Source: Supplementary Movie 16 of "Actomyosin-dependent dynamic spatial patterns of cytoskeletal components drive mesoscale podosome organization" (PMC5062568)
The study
The authors film human dendritic cells, grown from blood monocytes, and test whether and how podosomes in a cluster are connected. Podosomes are micron-sized adhesive structures with an F-actin core surrounded by integrins and adaptor proteins such as talin and vinculin. Local movement of labelled proteins is measured by time-window image correlation (twSTICS).

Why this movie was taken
It compares two adaptor proteins in one untreated living cell on a glass-bottom dish, expressing vinculin-GFP and talin-mCherry. Four panels, left to right: vinculin vector map, vinculin fluorescence, talin vector map, talin fluorescence. Arrows give the direction of measured movement; their size and colour give speed (scale 0 to 0.50 µm/min, blue to red; the meaning of white arrows is not stated). Maps lie on images filtered to remove immobile signal. Confocal frames were 15 s apart; fluorescence is a 10-frame moving average, matching the 10 frames used per map. The printed clock runs from 0 to 7 min. Scale bar 10 µm.

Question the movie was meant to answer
Do vinculin and talin move within the podosome cluster, and how do the directions of their movements compare?

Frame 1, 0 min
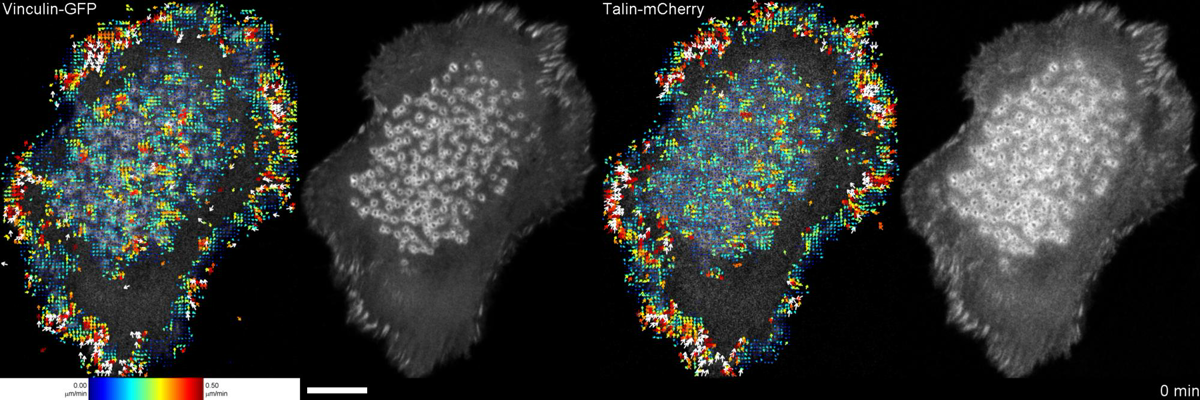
This dendritic cell grips the glass through a cluster of more than a hundred podosomes. Each has an F-actin core, unlabelled here and seen as the dark centre of a ring of adaptor proteins. In other work, talin binds integrin tails and links them to actin, and stretched talin exposes sites that recruit vinculin, which reinforces the link. Actin polymerisation pushes the core against the membrane while actomyosin filaments, radiating from the core and probably reaching neighbouring podosomes, pull on the ring. If such filaments couple podosomes, vinculin and talin engaged with the same network should drift in similar directions; the paired maps test this.

At the start the cluster is mature and dense. Vinculin is concentrated in crisp rings, whereas talin also fills the space between them, suggesting a talin pool there with relatively little vinculin. Both proteins are already moving: most vectors in the cluster are slow, with local patches approaching 0.3–0.5 µm/min where neighbouring arrows share a direction, yet no single direction spans the cluster. Vinculin seems to have more of the faster patches. The fastest vectors line the cell border, where elongated, focal-adhesion-like streaks hold both proteins; edge movement may contribute there. The zone between cluster and border yields few vectors, so measurable movement is concentrated at adhesive regions.

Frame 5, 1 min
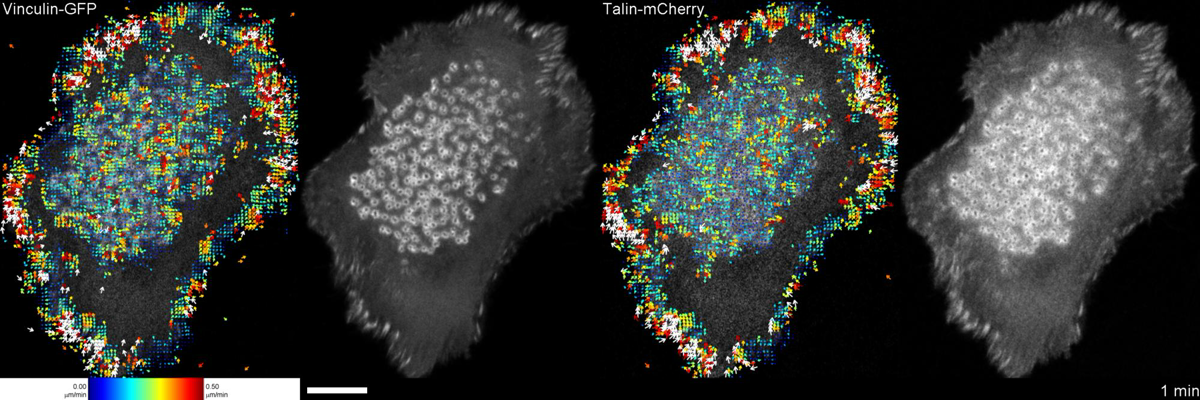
The podosome cluster holds its place and layout while the vinculin and talin within it keep moving, so the flow is internal remodelling rather than migration of the whole array. Nearly all the rings persist, yet the fast patches rearrange: a coherent talin patch near the cluster's lower flank fades, while faster talin movement builds along the flank facing the opposite cell border and lasts through several maps. Vinculin also gains scattered faster vectors. Each map pools about 2.5 minutes and shares six of its ten frames with the one a minute earlier, so some of that persistence is built in, and the changes reflect newly added movement.

Short-lived, local flow would fit actomyosin links tightening and relaxing between neighbouring podosomes, although adaptor exchange or small podosome shifts could contribute. Both proteins remain fastest at the border adhesions. Both are mobile in the same regions, but matching directions cannot yet be established across the cluster.

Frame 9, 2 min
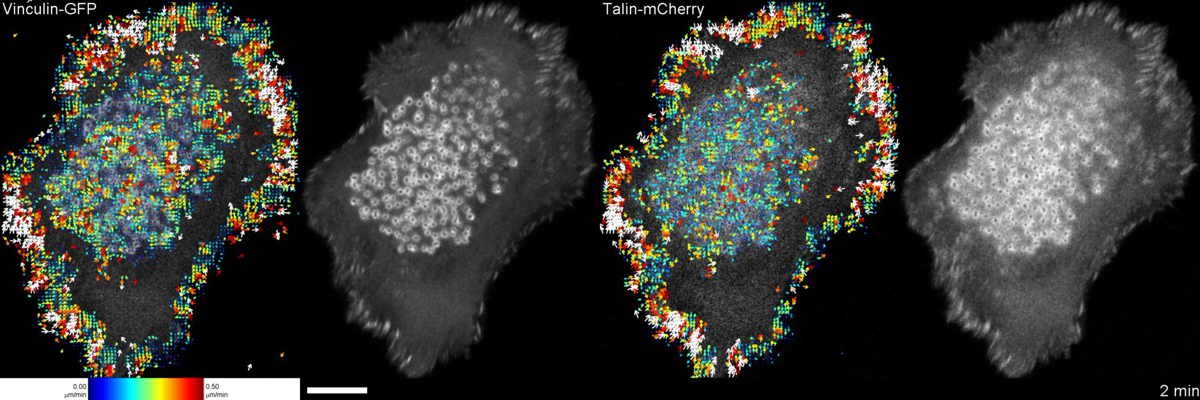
The cluster begins to give up its upper flank facing the opposite border: outer podosomes there dim in both adaptors, and talin's rim draws back by about 2 µm over the minute. The cell outline does not shift with it, so podosomes are being taken apart there rather than the cell moving. Talin consequently yields far fewer vectors on this flank, while vinculin, still held in the remaining rings, keeps yielding many; talin's low-contrast pool may also be harder to track.

Elsewhere most rings stay near their places while flow between and around them is redistributed. Talin's faster patch on that flank breaks up, and small fast patches appear deeper in the lower cluster. Vinculin gains more patches near 0.3–0.5 µm/min through the middle and lower cluster. This map shares only two of its ten frames with the one at 0 min, so the short lifetime of these patches is better supported. Local, fluctuating actomyosin tension would fit.

At the cell border, off-scale movement grows in both adaptors, and many of the fastest talin arrows point inward, suggesting adhesions sliding with retrograde actin flow or slight edge retraction.

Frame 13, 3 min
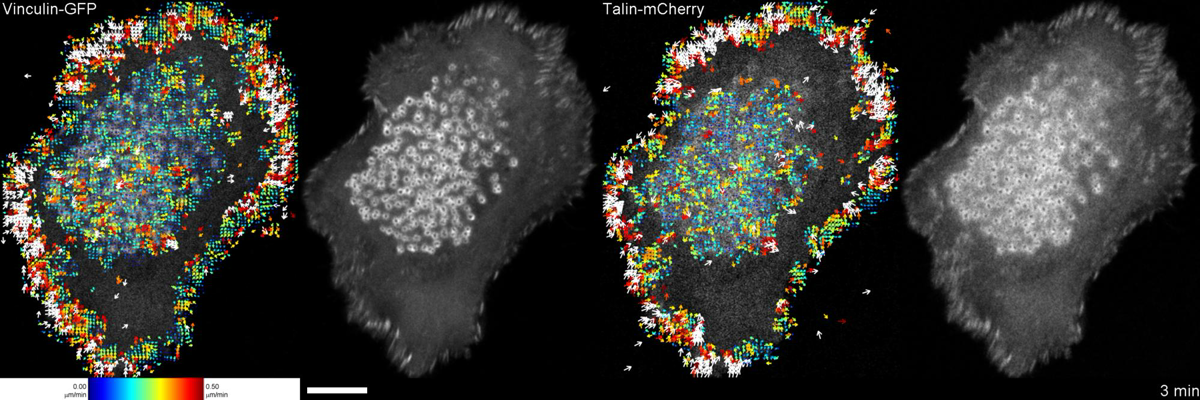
The cluster keeps thinning on its upper flank facing the opposite border, where talin's rim is now about 4 µm further in than at the start and several outer podosomes have gone from both adaptors. The rest of the array remains, though its podosomes are slowly shifting and turning over as adaptor flow changes again.

The clearest change is at the cluster's lower corner on the same side, where vinculin and talin speed up in the same spot within the minute. Both form a compact group reaching off-scale speeds, with talin's arrows pointing out of the cluster and vinculin's leaning the same way. A few linked podosomes pulled together would carry both proteins, though a shifting edge podosome could do the same. In mid-cluster a small, fast talin patch lasts through successive maps, then weakens. Vinculin becomes mostly slow in the upper cluster, keeping its faster patches in the middle and lower parts. This map shares no frames with the one at 0 min, so the slow, patchy cluster flow and the fast border are independently confirmed.

More border adhesions carry white arrows, probably off-scale speeds; along the upper border they point largely inward, fitting retrograde flow or slight edge retraction.

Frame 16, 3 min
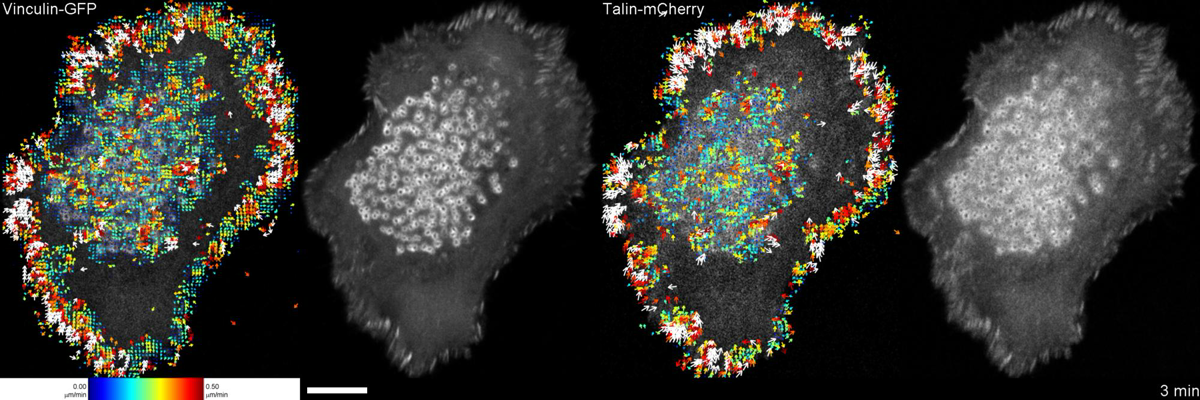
The two adaptors now move fast in the same places and, where arrows are large enough to read, in the same general direction, which favours a shared driver. At the cluster's lower corner, facing the opposite border, both vinculin and talin carry off-scale arrows pointing out of the cluster; talin's fan out more. Talin's group then shrinks, while vinculin's is only slightly smaller at the end. Meanwhile both gain faster movement along the mid-flank on the same side, vinculin more strongly.

A few linked podosomes pulled together would carry both proteins outward, but so would slight displacement or remodelling of an edge podosome, because both adaptors sit in the same rings. Correlation maps can also report a brightness change passing from one place to the next without material moving (PMC11987581). These maps share seven of their ten frames, so some persistence is built in. The agreement is readable only in the fastest groups, since slower arrows are too small.

At the border, talin in the adhesions still moves fast and mostly inward, consistent with continuing retrograde flow or slight retraction.

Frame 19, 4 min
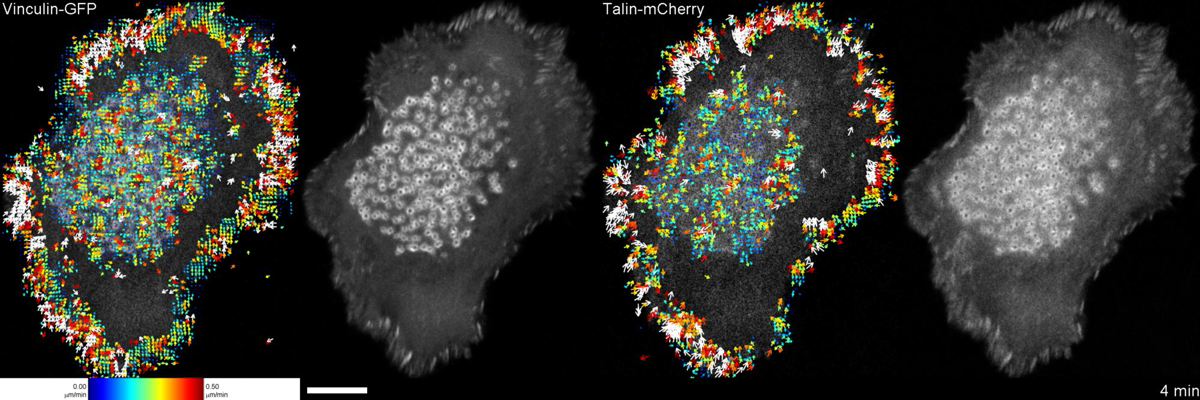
The two adaptors surge together again, this time along the mid-flank of the cluster facing the opposite border, and their fastest arrows point the same way. Talin builds within one map into a coherent band near or above 0.5 µm/min, then eases but stays fast. Vinculin grows an off-scale group in the same spot that peaks a map later and then loosens. In both, the arrows run obliquely outward toward the upper border; a second fast spot just inside also points toward the upper border in both proteins. Talin's lower-corner group has dispersed.

A brief pull on linked podosomes could carry both adaptors along. Remodelling is an equally good candidate, because a podosome ring at this very spot starts to dim while its neighbour in the arrows' direction stays bright, so the flow may report adaptors leaving one ring or brightness shifting between rings. Elsewhere vinculin gains scattered fast vectors while talin stays mostly slow, so the match is not uniform, or talin's diffuse pool masks its flow. Border talin continues mostly inward.

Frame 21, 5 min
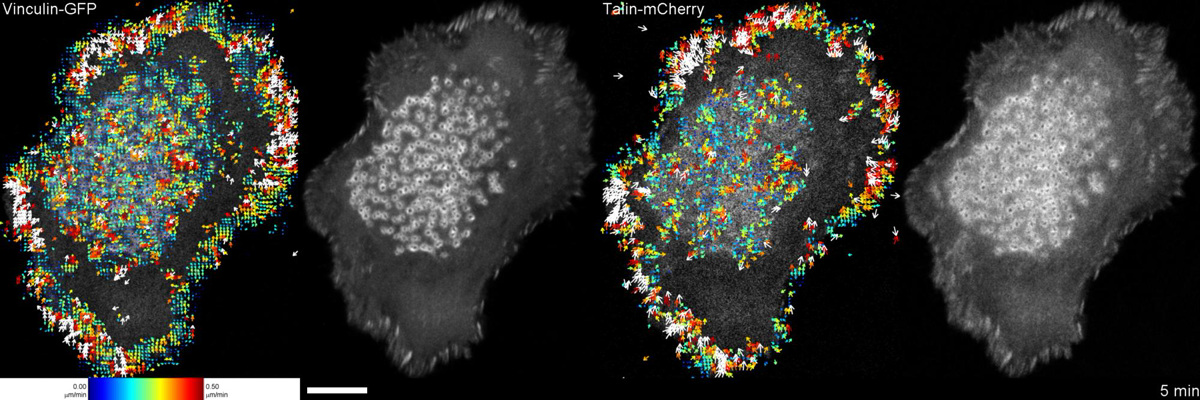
The two adaptors keep sharing the same active stretch of the cluster, the mid-flank facing the opposite border. Talin's group there persists but slows, mostly to around 0.35–0.5 µm/min, while vinculin's fast patch grows again nearby. This looks like one burst that lasts and slowly eases in talin rather than a new one, especially as these maps are only about 30 s apart and share eight of their ten frames.

The podosome ring under this patch keeps fading in both adaptors, so dismantling of a flank podosome is a likely contributor alongside tension on its links to neighbours. A little lower on the flank, several podosomes are crowded into a tight clump.

Vinculin also gains fast patches in the part of the cluster nearest the closer border, where talin shows only scattered small ones, so the match between the adaptors is still uneven.

At the border, talin stays fast; near the lower cluster its arrows are mixed, some pointing inward and some running along the edge.

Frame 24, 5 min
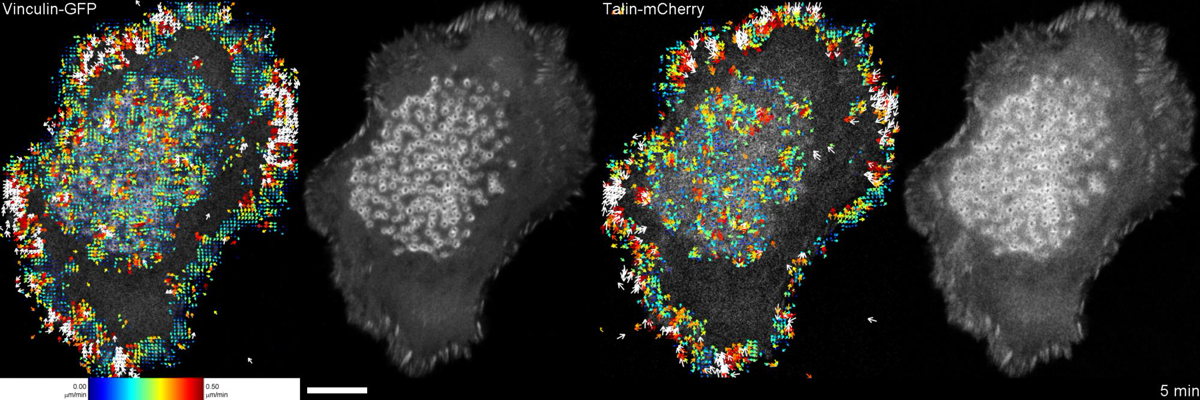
The shared burst of movement on the mid-flank facing the opposite border dies down in both adaptors. Talin's fast group there shrinks and slows to mostly intermediate speeds, and vinculin's larger patch breaks into small remnants. The podosome ring beneath it has dimmed further, so the burst could end because a local pull relaxed or because that podosome had largely come apart.

The two adaptors then become active together elsewhere. In the upper cluster talin's scattered fast vectors gather into a compact group near 0.5 µm/min, and vinculin has a smaller fast patch partly overlapping it. Talin also gains small patches in the lower cluster. Shared activity thus moves from one small group of podosomes to another, as local links or waves between neighbours would allow; in other dendritic cells, neighbouring podosomes fluctuate together while distant ones do not (PMC10202956). These maps share seven of ten frames, so the change comes from only about 45 s of new movement, and arrows in this new patch are too small to compare directions with confidence.

Along the upper border nearest the cluster, talin has fewer off-scale arrows, suggesting that adhesion flow is easing there, while vinculin stays fast.

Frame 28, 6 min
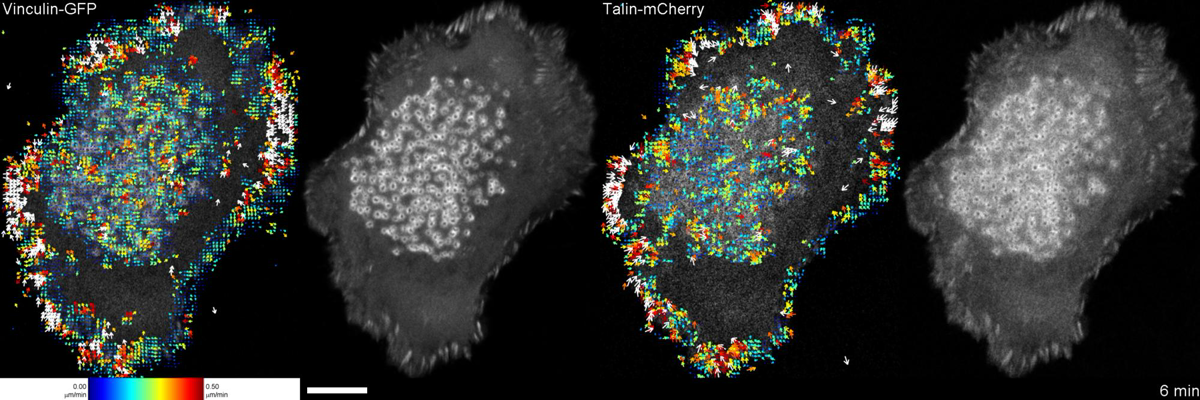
The cluster's internal flow calms in both adaptors. Vinculin loses most of its small fast patches and moves mainly at slow to intermediate speeds; talin quietens too, its compact group in the upper cluster breaking up. The exception is the mid-flank facing the opposite border, where talin speeds up into a tiny, apparently off-scale group pointing mostly out of the cluster. Vinculin has a smaller patch near 0.5 µm/min at that spot and small off-scale groups about 2 µm deeper, their arrows also slanting outward. The two proteins therefore still respond in the same stretch, more weakly and with imperfect overlap. So few vectors could also reflect one remodelling podosome or noisy tracking.

At the lower rim, a podosome is assembling where there was none, gathering vinculin and talin together, while an isolated podosome off the mid-flank dims. The array is renewing its members rather than holding a fixed set. Six of the ten frames are shared.

At the opposite border, talin's off-scale stretch shrinks to smaller groups, still largely inward, so adhesion flow or slight retraction is probably easing there; vinculin stays fast.

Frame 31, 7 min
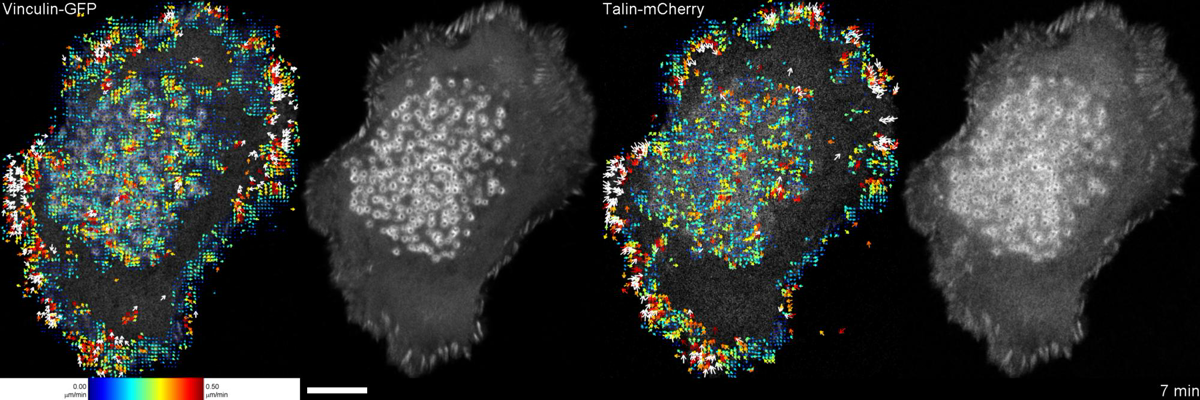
The adaptors stay restless to the end, and by now the cluster has clearly renewed itself: it holds about as many podosomes as at the start, close to 140, but only a minority still sit where they were, its upper flank facing the opposite border has drawn back by roughly 2–4 µm, and its rim toward the closer border has gained podosomes.

In this last minute talin's tiny off-scale group on the mid-flank slows and disperses, faster talin appears in the middle of the cluster and partly fades, and a new small group forms slightly lower on the flank. Vinculin has a small off-scale group at that same lower spot, and in both proteins the arrows point toward the upper border. Both also share a small fast patch in the middle of the cluster. A brief local pull on both adaptors would fit, as would podosome remodelling; seven of ten frames are shared and such tiny groups may include noise.

At the opposite border, vinculin's off-scale stretch now shrinks as talin's did, while talin's fastest arrows still point largely inward. The adhesions at the upper part of that border have faded greatly since 0 min, so flow eases where adhesions are being lost.

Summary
In this dendritic cell a cluster of roughly 140 podosomes keeps its number from 0 to 7 min but not a fixed lattice. Rings persist from minute to minute, yet most have moved, gone or been replaced by the end. The upper flank facing the opposite border draws back by roughly 2–4 µm, mainly in the first 3 min, while the rim toward the closer border gains podosomes and a new one assembles at the lower rim after 5 min. Actin cores, unlabelled, sit inside the adaptor rings; in other work, actomyosin filaments pull on these rings and link neighbours. Vinculin stays concentrated in rings, whereas talin also fills the space between them. Most cluster flow is slow, with short-lived local patches near 0.3–0.5 µm/min and no cluster-wide direction. Fast patches are most extensive at about 3–5 min in both adaptors, notably at the lower corner and then the mid-flank facing the opposite border, and subside by 7 min. Changing tension between linked podosomes could drive the patches, but podosome assembly and dismantling contribute visibly nearby, and the movie cannot separate them. Border adhesions carry the fastest movement, often inward, peaking near 3 min; most of the edge barely moves, so sliding and turnover of adhesions explain this better than general retraction.

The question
Vinculin and talin both move within the cluster: every map from 0 to 7 min contains cluster vectors, and maps sharing no raw frames (0, 3–4 and 7 min) agree. Their fast patches fall in the same places more often than chance through most of the movie, most strongly around 3–4 min, and this overlap fades when maps from different times are paired. Directions tend to agree. In the fastest groups, at the lower corner (3 min), the mid-flank (4 min) and the lower flank (7 min), both proteins' arrows point the same general way. Across the cluster, local movement re-estimated from the two smoothed fluorescence panels differs in direction by a median of about 40°, against about 65–95° when different times are paired. The match is partial, not vector for vector, and the original vector data would measure it better. Both adaptors sit in the same rings, so a shared podosome displacement or any channel crosstalk would also produce agreement, and correlation flow can report spreading brightness rather than moving material (PMC11987581). It does not prove a shared force.

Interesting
First, the cell's adhesions are remodelled along with the cluster. As podosomes are lost from the upper flank, the focal-adhesion-like streaks at the upper part of the opposite border lose more than half of their vinculin and talin signal, while new streaks appear at the tail tip and, late, along the upper border nearest the cluster. Talin bleaches slightly, but vinculin in the cytoplasm does not fall, so the loss is real. Whether the two are causally linked is unknown; longer filming with an actin label would test it.

Second, the mid-flank burst at 4–5 min sits on a podosome that fades while its neighbour persists, close to a tight clump of podosomes. The flow may report dismantling rather than a pull. Confidence is moderate; faster super-resolution imaging of actin and talin, with and without myosin II inhibition, could separate these. In other dendritic cells, blebbistatin slows F-actin flow (PMC10202956).

Third, talin's pool between rings contains relatively little vinculin. Talin-GFP in another cell of this study also fills the space around the cores, so the red fluorophore alone is unlikely to explain it. It may be talin under low tension, talin bound to integrin, or out-of-focus cytoplasmic signal; tension sensors, TIRF and photobleaching recovery would help.

